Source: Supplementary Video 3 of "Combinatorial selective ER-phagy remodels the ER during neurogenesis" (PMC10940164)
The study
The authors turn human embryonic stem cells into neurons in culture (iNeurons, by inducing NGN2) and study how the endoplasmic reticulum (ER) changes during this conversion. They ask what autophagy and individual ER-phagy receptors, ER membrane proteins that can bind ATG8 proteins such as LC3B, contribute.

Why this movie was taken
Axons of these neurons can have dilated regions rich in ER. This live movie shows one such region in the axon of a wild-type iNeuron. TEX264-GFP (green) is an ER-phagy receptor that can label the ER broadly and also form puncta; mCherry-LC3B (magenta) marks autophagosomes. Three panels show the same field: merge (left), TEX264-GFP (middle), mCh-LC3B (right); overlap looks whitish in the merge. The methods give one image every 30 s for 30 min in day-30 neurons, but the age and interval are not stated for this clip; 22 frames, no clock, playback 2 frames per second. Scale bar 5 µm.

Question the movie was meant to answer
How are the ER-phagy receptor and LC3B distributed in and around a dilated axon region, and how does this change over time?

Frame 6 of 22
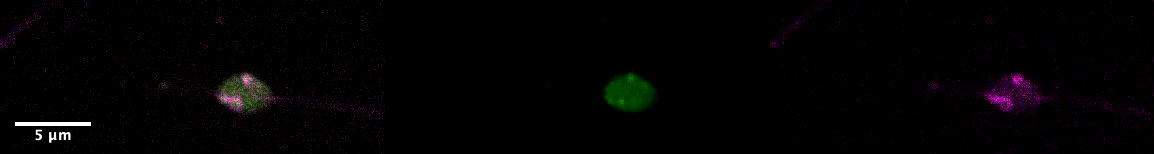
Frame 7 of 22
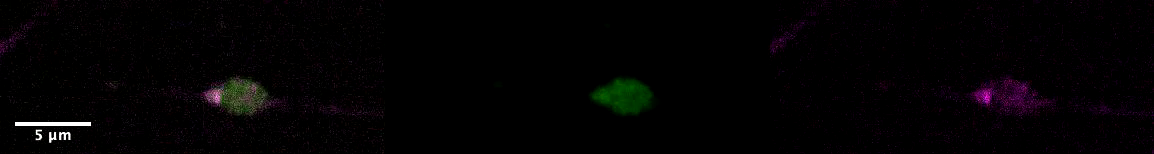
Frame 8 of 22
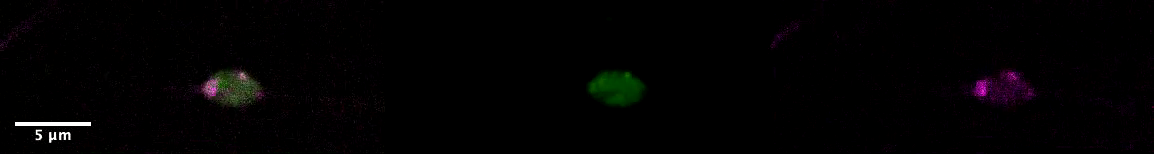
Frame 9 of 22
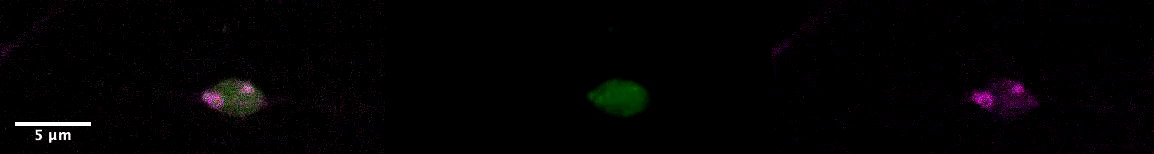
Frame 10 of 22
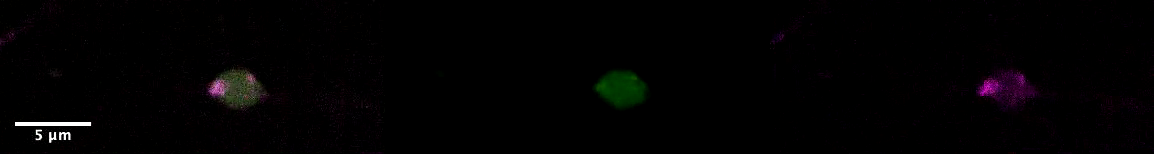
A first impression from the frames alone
The two LC3B sites appear to turn the same way around the ER store, then snap back: the swelling's contents may roll as one body. The notes treat the second structure as roaming and the far-shoulder site as separate. Read relative to the swelling's centre, both sites move clockwise together. In frame 6 one lies low on the near side and the other near the top. In frames 8-11 they sit at the neck and the upper far shoulder. By frames 15-17 the first has climbed to the near shoulder, and the second has dropped toward the far side and faded. My by-eye estimate is roughly 60-75 degrees for each, with fairly similar spacing in frames 8-14. In frames 1-5 LC3B on the far shoulder also slides clockwise toward the opposite neck, although its identity there is less secure. In frames 21-22 bright LC3B is back at the neck with weaker LC3B at the upper far shoulder, much like frames 8-11, as if the body had turned back. Co-rotation is an inference. It would explain the roaming, the fading and the apparent return without separate motor runs, recruitment or degradation. Possible causes are torque from motors on microtubules skirting the swelling, axon twisting, or circulating ER. It is uncertain because frame 13 partly reverses the trend, frame 7 is ambiguous, and only two sites can be followed.

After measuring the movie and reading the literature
Two autophagy spots drift, but not clearly together
In one axon swelling, two autophagy-marker spots on the edge of the ER both drift clockwise for part of the movie, but at different times, and only one comes back, so this film does not show the swelling's contents turning as one body.

This rests on one swelling with two trackable sites. The tests that would settle the mechanism, a marked ER patch, volume imaging and motor inhibition, cannot be done on this file.

The swelling is a lemon-shaped ER body about 3.3 by 2.3 µm. After a punctum leaves in frame 5, LC3B marks two sites: A on the near side and B on the upper far side.

The reader's eye was partly right. By frame 16 both sites lie further clockwise than in frame 6, A by 92° and B by 64°. A then goes back to the neck by frame 22. Changing the segmentation 108 ways hardly alters this. TEX264 located near the same sites drifts the same way.

What is not supported is that they turn together and snap back. From frame 8 to 11, B moves 30° and A 9°; from 11 to 16, A moves 59° and B 10°. On the return A moves 54° and B 1°. A takes about six frames, so nothing snaps. Of A's three large steps, only one, frame 6-7, is matched by B. Spacing ranges over 105-160°. A rigid body located to within 6-8° would rarely give that scatter; one located to only 12° could. Comparing the two channels puts the error nearer 6-8°. A simple roll about the axon also fits poorly, because each site shifts about 1 µm along the axis.

Some measurements lean the other way. Steps share a sign in 8 of 12 cases. Positions of A and B correlate at 0.72 over frames 8-16, though drifting random tracks often do so (p = 0.095). B is unseen in frames 17-19, so its identity on the return is uncertain. ER texture is too bleached and compressed to decide: only 3 of 16 frame pairs exceed the null.

I therefore favour two sites moving mainly separately (about 0.7). That they are autophagosomes driven by motors is inference. A brief, out-of-plane or slipping joint turn remains possible (about 0.1).

The paper uses this movie only to show a punctum leaving. Fig. 4e ends at 90 s, and Fig. 2 and Extended Data Fig. 2 show fixed material for these structures. It reports stops and backward runs of axonal puncta, and LC3 organelles dwelling at boutons are known. No other movie can test the claim. What is left is one ordinary local back-and-forth movement.

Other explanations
1) Sustained whole-content rotation in the image plane.
For: shared net clockwise drift; f6-7; 8 of 12 same-sign steps.
Against: spacing, timing and B's lack of return. Masked TEX264 texture exceeds its null (0.68) in only 3 of 16 pairs: f16-17 best +4° (A +7°) and f17-18 best 0° (A +16°), small steps that hardly discriminate; f8-9 best +42° (A -4°). At f11-12 texture prefers +16° (r 0.60) over A's -33° (r 0.09), but below the null. Inconclusive overall. Likelihood 0.07.

2) Roll about the axon axis.
For: outline would not change.
Against: a pure roll keeps position along the axon, but each site shifts about 1 µm along it. Likelihood 0.03.

3) Rotation about an arbitrary 3D axis, or circulating ER carrying both sites with slip. Two sites in one plane cannot exclude it; nothing favours it. Likelihood 0.08.

4) Identity swaps or focus changes: B unseen in f17-19; A double in f21-22. Likely as a contributor (about 0.4), overlapping with the main reading. Likelihood as the main cause 0.12. It would weaken every angle comparison, including the original claim.

5) Centroid/shape artefact. Buds were removed and 108 settings move angles only 1-4°, so it does not create A's excursion, though it adds error to small steps.

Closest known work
Nearest opened: PMC10940164 (source), same movie. Reports a punctum leaving the dilation and stops/backward runs of axonal puncta; does not describe the later movement inside the swelling.
PMC6884526 (opened): LC3b/SIPA1L2 amphisomes stop and dwell at presynaptic boutons in rat hippocampal neurons. Same: LC3 organelles lingering at local axonal sites. Differs: boutons, not ER-filled swellings; no within-site tracking in the passages read.
PMC7837115 (opened in part): ATG5 loss makes axonal ER accumulate; no such motion in the passages read.
PMC5638882 (abstract only): rotation of single nanorod cargoes in live cells.
PMC9634976: could not be opened.
Left as new: only a description of one neck-to-shoulder-and-back excursion of one LC3B site in one swelling. My searches found no paper on rotating swelling contents.

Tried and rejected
- Single-setting peaks, replaced by 108 settings.
- LC3B polar correlation: dominated by site A, so it cannot test co-rotation.
- Unmasked TEX264 texture: shares puncta with A and B; its synthetic control was cleaner than real data. Adding known rotations to the real next frame was recovered 4 of 4 times in 7 of 14 pairs, but that only restates that the best match was near zero, so it is not a power test.
- Masked texture: only 3 of 16 pairs above null; inconclusive.
- Step signs: 8 of 12 agree; not discriminating.
- Setting SD (1-4°) as the error: too optimistic once TEX264 is compared with LC3B.
- A comparable swelling in Video 2: not resolvable.

